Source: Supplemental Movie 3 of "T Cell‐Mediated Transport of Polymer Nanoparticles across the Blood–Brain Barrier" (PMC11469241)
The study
The authors attach 200 nm fluorescent, PEG-coated polystyrene nanoparticles to the surface of activated effector/memory CD4+ helper T cells and test how these cells interact with the blood-brain barrier, compared with unmodified T cells.

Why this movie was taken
It appears to be one of the example recordings from the live flow assay, used to illustrate how individual arrested T cells were classified by behaviour. T cells are perfused over a TNF-alpha-stimulated monolayer of primary mouse brain microvascular endothelial cells. Single panel, transmitted light (the paper says differential interference contrast); nanoparticles, when present, are shown in green. The two frames checked are greyscale, so these may be unmodified control T cells, but this is not certain, nor is the behaviour category shown. In the assay, shear is 0.2 dyne/cm2 for a 5 min accumulation period, then 1.5 dyne/cm2. White arrow: flow direction (right to left). One frame every 10 s; printed clock (min:sec) 00:00 to 25:10. Scale bar 30 µm.

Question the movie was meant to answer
What does a T cell do on the endothelial monolayer under flow over about 25 min?

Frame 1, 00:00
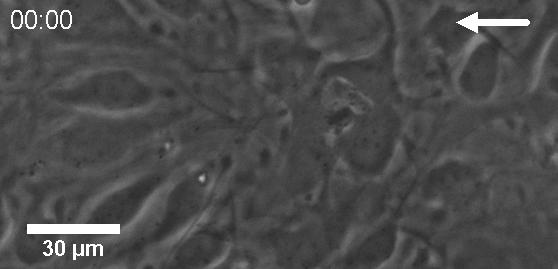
Brain microvascular endothelial cells form the sheet here, a culture model of the blood-brain barrier. In the body, such cells seal their borders with tight and adherens junctions, and few T cells get past them. TNF-alpha shifts them into an inflamed state: in this type of culture it is known to raise ICAM-1 and VCAM-1, the ligands for the T cell integrins LFA-1 and VLA-4. A T cell caught from flow by these bonds is normally activated further by chemokine signals, flattens, and crawls, often against the flow, until it finds a place to cross, either between or through endothelial cells. The experiment asks which of these steps an arrested effector/memory T cell completes, or whether shear pulls it off.

At this moment the barrier appears confluent and at rest. The endothelial cells are thinly spread, with elongated or oval bodies, probably thicker nuclear regions, outlined by bright edges, and no obvious gaps between them. No T cell can be identified with confidence on the sheet; a small rounded body cut off at the upper edge could be one. The rough, granular patch on a central endothelial cell is more likely debris or a dying cell. This is therefore probably the baseline before arrest.

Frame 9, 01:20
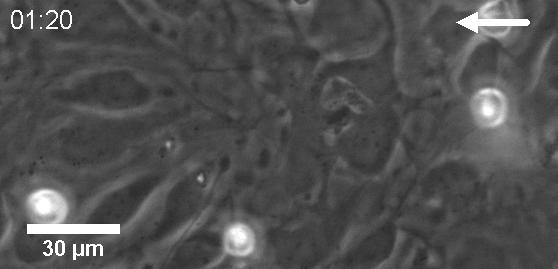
T cells are now reaching the inflamed endothelium, which fits the low-shear accumulation phase and supports the earlier reading of the first frame as a pre-arrival baseline. Most are only passing: since the start, blurred or streaked bodies have appeared in single frames and gone by the next, as expected of cells carried above the sheet or tumbling along it. The three bright, round cells in focus now lie close to the endothelium but have not spread, and two of them are new in this frame, so arrest is unproven.

The best candidate for arrest is the dimmer cell at the upstream upper edge, still nearly in place after 10 s and perhaps flattening, probably as VLA-4 and LFA-1 engage VCAM-1 and ICAM-1. The round cell just below it sits about 7 µm upstream of one seen 10 s earlier; that is fast for crawling, so it may be a different cell. The endothelial sheet shows no visible response.

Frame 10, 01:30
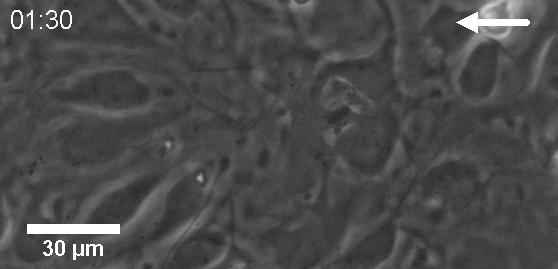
The inflamed endothelium has held only one of the T cells that were near its surface. All three round, unspread cells have gone within 10 s, so none had arrested firmly. The one just below the upper-edge cell disappeared too, which weakens the idea that it was crawling upstream. Their sharp outlines suggest they were moving slowly or briefly tethered, probably through a few short-lived bonds, perhaps VLA-4 on VCAM-1, that broke before chemokine signals could strengthen integrin adhesion. Crossing seems unlikely: 10 s is far too short for diapedesis, which usually takes minutes, and the endothelial cell where one had been looks intact, with no T cell within or beneath it.

The T cell at the upstream upper edge stays put, which strengthens the case for firm arrest. It looks brighter, but a haze beside it may be another cell passing, so spreading remains unproven. Another bright body, probably an arriving T cell, is entering from upstream.

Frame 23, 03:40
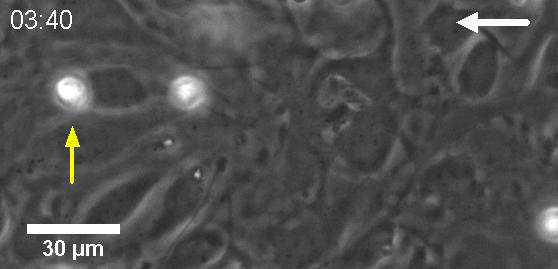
The inflamed endothelium has now captured a T cell that is braking to a near stop, the one the authors mark with an arrow. It is first seen at 03:20 on an elongated endothelial cell; a round T cell stood slightly upstream there at 03:00, but the site was empty at 03:10, so that was probably a different cell passing by. Since 03:20 the marked cell has slipped about 5 µm downstream in 10 s and then only about 2 µm in the next 10 s. Cells floating freely near the surface at this shear should travel tens of micrometres per second, so bonds must be holding it, probably VLA-4 on VCAM-1, perhaps with PSGL-1 on P-selectin. The slowing suggests chemokine signals are strengthening integrin adhesion. It is still round and bright, so it has not yet spread or polarized, and firm arrest is unproven.

A second round T cell has just appeared upstream of it; other T cells came and went. The upper-edge T cell receded out of view gradually, between about 02:00 and 03:00, which fits crawling off across the flow better than sudden detachment. The endothelial sheet looks unchanged.

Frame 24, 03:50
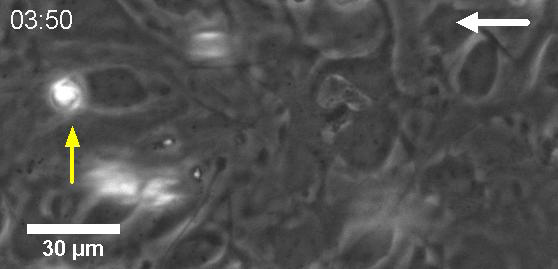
The marked T cell is still held by the inflamed endothelium while the T cell just upstream of it has been lost, so neighbouring cells that looked alike 10 s ago differed in adhesion. The marked cell has slipped only about 1.5 µm further downstream, much the same as in the previous 10 s and far less than the 5 µm before that. This near-stop fits integrin bonds, probably VLA-4 on VCAM-1 with LFA-1 on ICAM-1 joining in, that form about as fast as drag breaks them. It is not yet a full stop. The cell stays round and bright, and its slightly more textured surface could reflect early ruffling or just rotation, so polarization is unproven.

The lost T cell had probably only tethered briefly before its bonds gave way; it was too unspread to have crossed in 10 s. Other T cells streak past out of focus, showing that flow and cell supply continue. The endothelial sheet shows no visible response beside the held cell.

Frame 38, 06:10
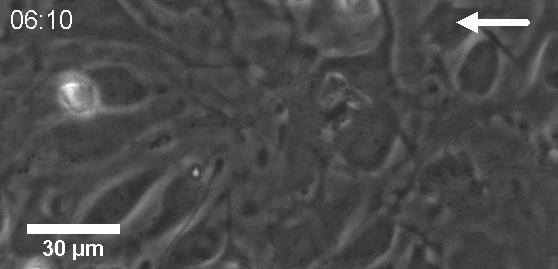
The marked T cell has passed from braking to firm arrest, and the endothelium now appears to let it spread and begin to crawl. It stopped slipping by about 04:00 and held its place to about 05:00. Between 04:40 and 05:00 its bright round centre faded, leaving a ring about 14 µm across, as when a rounded cell flattens; a small focus change may add to this. From about 05:20 it has shifted about 4 µm upstream, onto the downstream edge of the endothelial nuclear region, so drag cannot explain the move. Probably LFA-1 on ICAM-1, strengthened by chemokine signals, anchors it while actin pushes its front against the flow. Its upstream side looks greyer and thinner, but no clear uropod shows, and its bright rim suggests it remains mostly above the endothelium.

Passing cells are hardly seen after 04:40, which fits the planned switch to higher shear, about 1.5 dyne/cm2, at the end of accumulation. A ringed T cell is coming into view at the upper edge, more than 40 µm downstream of where the first upper-edge cell was lost. Its rim was already faintly there by 03:40, too soon to have crawled that far, so it is probably a different cell.

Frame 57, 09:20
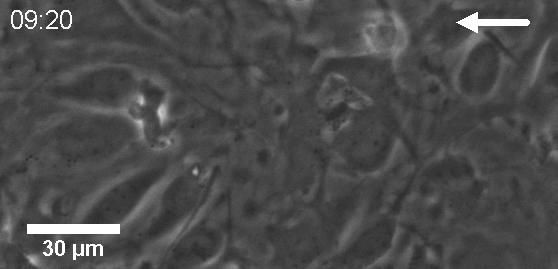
The marked T cell has gone from polarizing to sustained crawling against the flow, and may now be pushing parts of itself into or under the endothelium. It advanced about 24 µm upstream in 190 s, roughly 7 to 8 µm/min with no long stop, along the edge of the endothelial nuclear region. Actin protrusion at its front, with LFA-1 on ICAM-1 probably resisting drag, would explain this.

From 06:40 its body darkened inside a broken bright rim, and by 09:20 dark lobes extend across the flow, spanning about 22 µm, with a small rounded part behind. In similar assays, darkening marks T cell parts beneath the endothelium, so diapedesis may have begun. Extreme flattening or probing protrusions could look similar, and bright parts suggest it is not fully across. The endothelium shows no obvious gap.

A second T cell, the ringed one, has crawled in from the upper edge, alternating between rounded and flattened, then moved about 10 µm upstream in the last minute. Its return to a round, bright form at 07:50 without being swept away shows that little spreading is needed to resist this shear.

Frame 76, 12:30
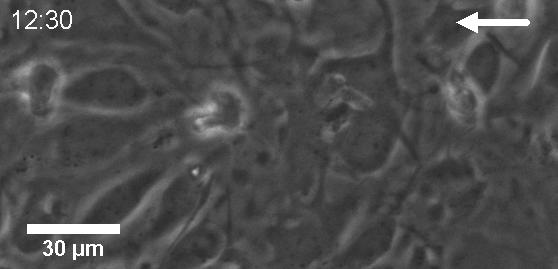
The marked T cell keeps crawling against the flow and has not visibly crossed; its darkest phase looks most like a failed probe. Until about 10:10 two dark lobes flank one compact bright remnant of the body, a look that in companion recordings can come before crossing. The authors' arrow returns at 10:10. Then the remnant disperses, and by 11:00 the lobes become a broad front with a narrow, probably uropod-like rear; by 12:30 the cell is compact with a bright halo. That weakens my earlier case for diapedesis: probing or flattening that it later withdrew fits better. It never stops for long, covering about 22 µm in 190 s, again about 7 µm/min, and leaves the first nuclear region for thinner endothelium. Actin at the front and myosin contraction at the rear probably turn LFA-1/ICAM-1 grip into movement. The dark, granular patch behind it belongs to the endothelium, since it was there before the T cell came.

The second T cell moves faster, about 10 µm/min, upstream and across the flow, then skirts a nuclear region. A third crawls in from downstream by 11:30, so upstream crawling is common here. The endothelium shows no lasting gap.

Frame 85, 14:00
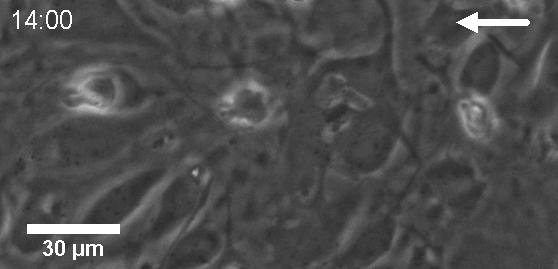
The T cells are still searching the inflamed endothelium, and none visibly crosses. The marked cell advances about 9 µm against the flow in 90 s, near 6 µm/min. It keeps its bright rim and a ragged, probably uropod-like rear, so it remains largely on the luminal side.

The third cell shows the polarization cycle best. It begins broad, lying across the flow at the downstream end of an endothelial nuclear region, and barely advances for 10 s. By 13:00 it pushes a front onto that region, elongates with its rear trailing, then draws the rear in and moves on, covering about 17 to 19 µm. Front actin protrusion and rear myosin contraction probably drive this. The cell is most likely climbing over the nuclear bulge; passage beneath cannot be excluded, but its rim stays bright.

The second cell thins along a nuclear border by 13:00, then abruptly rounds up by 13:20. It probably retracted from an unproductive probe, yet enough adhesion remained to hold it against shear. The endothelium shows no lasting gap.

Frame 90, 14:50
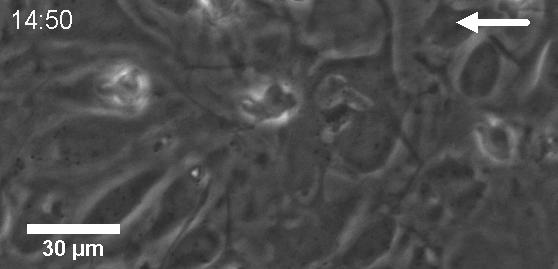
The T cells keep patrolling the luminal face of the inflamed endothelium; all three gain ground against the flow, and none visibly crosses. The third cell finishes traversing the nuclear bulge, advancing about 10 µm in 50 s. It draws in its forked rear and rounds up near the upstream end, while the dark nuclear region reappears behind it apparently undisturbed. With its bright rim, that favours climbing over rather than passing beneath.

The marked cell gains about 7 to 9 µm unevenly, with brief near-pauses between advances of its dark, lobed front; its small, ringed rear, probably the uropod, catches up later. This fits actin protrusion alternating with myosin-driven retraction, though the front may also be probing the endothelium.

The second cell leaves the nuclear border, moves about 10 µm upstream and across the flow, and broadens into a darker body with a bright rim. Its earlier rounding was therefore temporary; renewed integrin adhesion, probably LFA-1 on ICAM-1, would explain the respreading. The endothelium shows no lasting gap.

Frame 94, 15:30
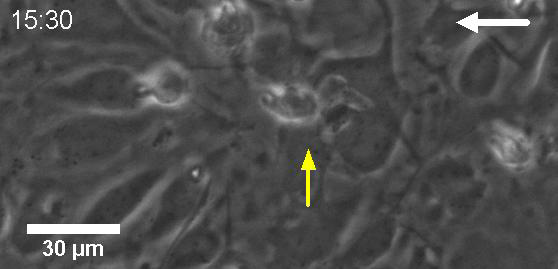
The T cells keep crawling on the luminal face of the inflamed endothelium, and the third cell gives the clearest example of how one stride is made. By 15:00 it pushes a dark lobe upstream, probably an actin-driven front gripping through LFA-1 on ICAM-1. The body stretches and follows, then compacts by 15:30 with a short forked rear, probably a uropod pulled in by myosin. It gains about 12 µm in 40 s, well above its recent pace, and leaves the nuclear bulge intact behind it, which further supports climbing over.

The marked cell advances about 6 µm, near 9 µm/min, and its front reaches the granular patch on the central endothelial cell. The authors' arrow returns there at 15:20, perhaps flagging a coming event, but the bright rim persists and nothing shows crossing. The second cell shifts about 5 µm upstream and becomes brighter and ruffled. Another T cell comes in from the upper edge, spreads thinly at 15:20, then compacts, probably a brief probe.

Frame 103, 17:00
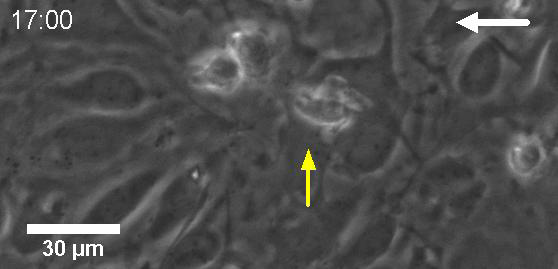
The T cells remain on the luminal face of the inflamed endothelium, now meeting obstacles and each other. The marked cell lingers at the granular patch until 16:00, then pushes upstream onto it, covering its dark part by 16:20. It gains about 10 µm in all, then slows. Its outline blurs into the patch, so a probing front below the surface cannot be excluded, but the bright edge visible at 17:00 favours climbing over rather than diapedesis.

The third cell crawls about 17 µm upstream, fastest at first, and slows as it presses against the upper-edge arrival from about 16:30. That cell has moved about 10 µm and spread into a darker body beside an endothelial nuclear region, probably through renewed integrin grip. Contact with it may slow the third cell, though ordinary stop-and-go crawling could too.

The second cell rounds up brightly and stalls from 16:20 to 16:40, then shifts about 4 µm upstream, so enough adhesion survives to resist shear. The endothelium shows no lasting gap.

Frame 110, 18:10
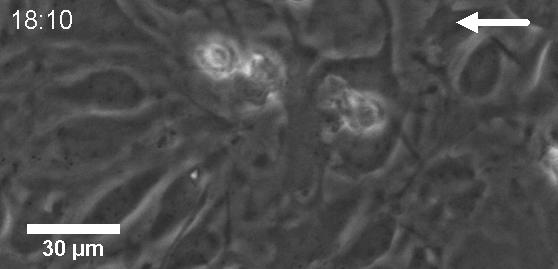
The T cells stay on the luminal face of the endothelium, and the marked cell gets past its obstacle. Its rear draws in until about 17:40, then its front pushes off the granular patch toward the next endothelial nuclear region. The patch reappears behind it much as before, which strengthens the case for climbing over rather than diapedesis.

The third cell finds its upstream path occupied and turns across the flow. From 17:40 a dark lobe grows from its flank, and by 18:10 a bright, round body sits there, displaced about 5 µm sideways. This is probably an actin protrusion that the body followed; the quick return to a bright, round form argues against lasting entry below the endothelium. The upper-edge arrival, still touching it, shifts about 8 µm mostly the other way and spreads a dark lobe, perhaps as contact redirects both cells, though independent turning is possible. The second cell crawls upstream, partly out of view.

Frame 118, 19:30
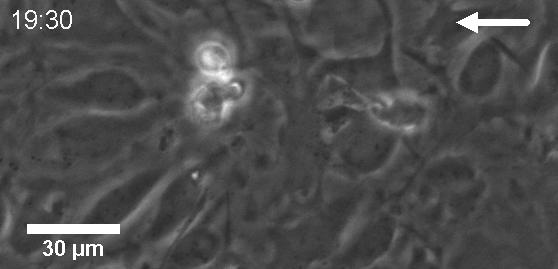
The T cells remain on the luminal face of the inflamed endothelium, and the marked cell moves free of its obstacle without letting go completely. It gains about 12 µm upstream in 80 s, near 9 µm/min. From 18:40 its rear draws out into a thin strand reaching back to the granular patch, probably a stretched uropod or retraction fibre still stuck there while actin drives the front onward. Its dark body could be partly beneath the endothelium, but the bright rim fits flattening better.

The upper-edge arrival now crawls mostly downstream, about 15 µm, swinging around the third cell without losing contact. Its dark lobe spreads, compacts and spreads again ahead of a small, ringed knob, probably the uropod. This polarity suggests active crawling, perhaps helped by drag, rather than detachment. The third cell stays round and nearly still, so it is poorly spread but held by the endothelium, its neighbour, or both. The second cell has left view upstream.

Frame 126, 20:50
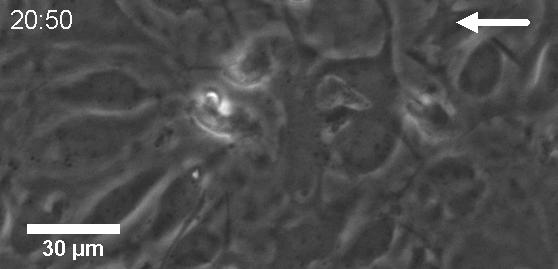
The third T cell stops being held round and respreads. By 20:00 a dark lobe pushes from its upstream side, probably an actin-driven front regaining LFA-1 grip on ICAM-1, and the bright, round body empties into it. The cell then crawls about 13 µm, mostly upstream, and parts from its neighbour by 20:50. Its stall was therefore reversible, and contact with the neighbour had not trapped it.

The upper-edge arrival ends its downstream excursion. It fans out thinly across the flow from 20:00, with its ringed knob, probably the uropod, now facing the third cell, then extends a dark lobe upstream from 20:20. Its front has thus reoriented, which supports active steering over drag.

The marked cell gains about 10 µm, near 8 µm/min. Its rear frees itself from the granular patch around 20:20 and draws in, probably by myosin contraction. By 20:50 it is darker and angular with a fainter rim, so early entry beneath the endothelium is possible, but similar darkening earlier reversed.

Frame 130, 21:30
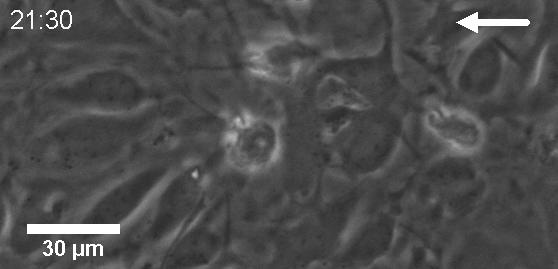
The T cells keep crawling against the flow over the endothelium, and the marked cell again reverses its darkening. By 21:00 its bright rim returns, and by 21:30 it is a compact oval inside a full halo. This argues against the entry I raised at 20:50 and favours another flattening or probing cycle above the sheet. It gains about 9 µm in 40 s, faster than before.

The upper-edge arrival separates protrusion from body movement. Its thin upstream margin, probably an actin-rich lamella held by LFA-1 on ICAM-1, stays almost fixed while the dark body flows toward it and the ringed knob follows about 10 µm. The cell ends rounded, consistent with myosin-driven contraction pulling the rear in.

The third cell moves away, gaining about 8 to 10 µm upstream. Its rear narrows into a fork, then after 21:20 a dark wedge extends along an endothelial nuclear border. That could be a probe beneath the surface, but its bright rear remains above. The endothelium shows no lasting gap.

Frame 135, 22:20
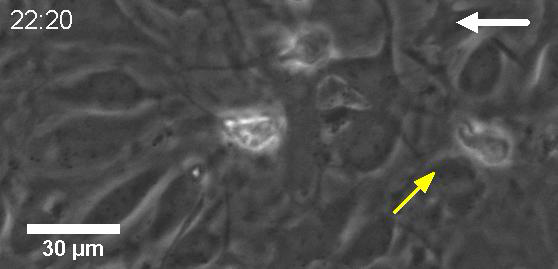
The T cells remain on the luminal face of the inflamed endothelium, showing that firm grip and forward travel are separable. The marked cell keeps up its quick recent pace, about 10 to 11 µm in 50 s or near 13 µm/min, upstream and slightly across the flow. It stretches into a dark front by 21:50 to 22:00, then compacts inside its halo, with a curled rear, probably the uropod, following. Front actin protrusion and rear myosin contraction, gripping through LFA-1 on ICAM-1, would explain this. The authors' arrow points to it from 21:40, but nothing suggests crossing.

The third cell's dark wedge disappears by 21:50 as the cell rounds up inside a bright rim, so the possible probe at 21:30 was brief or only flattening. It advances about 9 to 10 µm upstream, still trailing a forked rear.

The upper-edge arrival stays nearly in place, shifting only 3 to 4 µm across the flow. A thin margin spreads from its flank, then its surface brightens into folds and a straight ridge by 22:20, probably ruffling membrane as a protrusion is withdrawn. Adhesion still holds it against shear.

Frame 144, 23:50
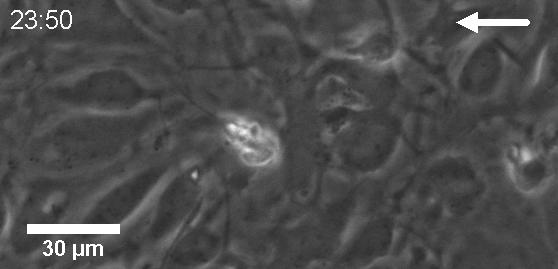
The T cells stay individually tuned on the inflamed endothelium: two crawl quickly while one holds still and may have begun to push beneath the surface. The stationary upper-edge arrival withdraws its thin margin by 23:00 and pivots obliquely almost in place, its body bright and folded. From about 23:20 a flat, dark patch without a halo appears at its downstream flank, and by 23:50 it is about 6 µm wide. This is perhaps a protrusion slipped under the endothelium, as T cells that cross in companion recordings show dark parts beside a bright, rounded body. A shift or small gap in the endothelium cannot be excluded.

The third cell gains about 7 µm by 23:00, its dark front spreading beyond a bright, forked rear, then sweeps about 15 µm upstream in 50 s, near 18 µm/min. Its rear draws into long, thin tails as its body dims, as expected if actin drives the front faster than myosin retracts the rear. Its route follows a bright endothelial edge that is then hard to see. Partial passage beneath the endothelium is possible, but the curved bright rim and rapid travel fit flattened luminal crawling better.

The marked cell advances about 16 µm, near 11 µm/min, upstream and across the flow. Its rear stays ruffled, and nothing shows crossing.

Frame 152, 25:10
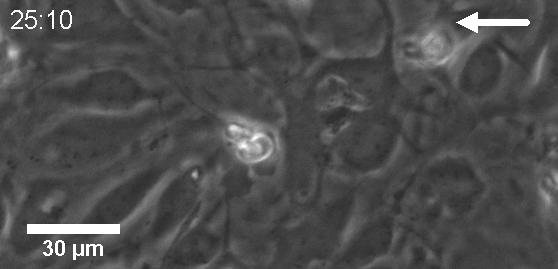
The recording ends with two T cells still crawling on the luminal face of the inflamed endothelium, while a third may be starting to cross. The stationary upper-edge arrival barely moves and stays bright and folded, but the dark, flat patch at its flank widens to about 10 µm by 24:30, and a second lobe, about 7 µm wide by 25:10, appears beside it. This growth from one fixed spot suggests protrusions spreading beneath the endothelium. Most of the body remains above, so crossing is at most begun, and a shift or small gap in the endothelium could look alike.

The third cell gains about 17 µm upstream, near 13 µm/min. It draws in its long tails by 24:40, thins out at 25:00 against the next nuclear region, then brightens and rounds up with a small knob, probably the uropod. The endothelial edge it had obscured reappears intact, so the partial passage I raised for it at 23:50 now looks unlikely.

The marked cell's rear advances about 10 µm as it partly leaves view upstream, so its fate is unknown. After arrest, it crawled against shear for about 20 min, probably on LFA-1/ICAM-1, without visible diapedesis. Another bright cell enters from downstream after 24:30, probably crawling.

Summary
TNF-alpha-inflamed brain endothelium captures T cells from flow, probably through VLA-4 on VCAM-1 and LFA-1 on ICAM-1, and then serves as the surface they search. Until about 04:40 many T cells passed, and several tethered only briefly (01:20 to 01:30). The marked cell was first held at 03:20, stopped by about 04:00, flattened by 05:00 and was moving upstream by 06:10. It then covered roughly 150 µm against the flow at about 8 µm/min, partly leaving view at 25:10. Its front repeatedly spread dark and thin, then its rear drew in, as expected of actin protrusion and myosin contraction. It passed the granular patch between about 15:30 and 18:10, and its rear came free around 20:20. Other T cells crawled too: the third from about 11:30, at up to about 20 µm/min, while the upper-edge arrival turned downstream at 18:10 to 19:30 and later held nearly still. From about 23:20 dark, flat lobes grew from this stationary cell's flank, perhaps the start of diapedesis. The endothelium showed no clear, lasting gap.

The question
An effector/memory T cell on this endothelium arrests, polarizes and crawls, mostly against the flow, for about 20 min without visibly crossing. The movie answers this clearly for arrest and crawling: braking and arrest at 03:20 to 04:00, flattening and first upstream movement at 05:00 to 06:10, and the marked cell's displacement at 06:10, 14:50, 20:50 and 25:10. It answers only partly for diapedesis. The marked cell's darkening at 09:20 and 20:50 suggested possible entry but reversed by 12:30 and 21:30; probing beneath the surface cannot be excluded, and its fate beyond view is unknown. The stationary cell's dark lobes at 23:20 to 25:10 may be a beginning, but no crossing is completed. The likely category for the marked cell is continuous crawling. A few cells, without visible nanoparticles, cannot give frequencies or show a nanoparticle effect.

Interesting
1. T cells mostly crawl upstream. I am confident of the direction, not of its cause here. In this type of culture, crawling against flow depends on ICAM-1 and ICAM-2 [PMC8121105], and on other endothelium blocking LFA-1/ICAM-1 turns CD4+ T cells downstream [PMC6527389]. Chemokine on the endothelium could still bias them; reversing or stopping flow, with and without that block, would separate these.

2. T cell bodies darken and brighten reversibly. These cycles could be flattening, or probes pushed into the endothelium that fail to find a crossing site; crawling on this endothelium is known to involve protrusions extended into it and withdrawn [PMC8121105]. The cycles are clear; their meaning is uncertain. Live confocal imaging with labelled T cell and endothelial membranes and junctions would show whether protrusions go below the surface.

3. Two touching T cells slow and change direction (16:30 to 20:50): one stalls while the other swings around it downstream, then both separate and respread. Contact may redirect polarity, but independent turning is possible; my confidence is low, from one encounter. Tracking many encounters against matched solitary cells, at several cell densities, would test it.

4. The one cell that stops crawling is the one that grows dark, flat lobes (23:20 to 25:10). Stalling may mark a site that permits crossing; confidence is low, since the recording ends first and an endothelial shift could look alike. Longer recordings with labelled endothelial junctions would tell.

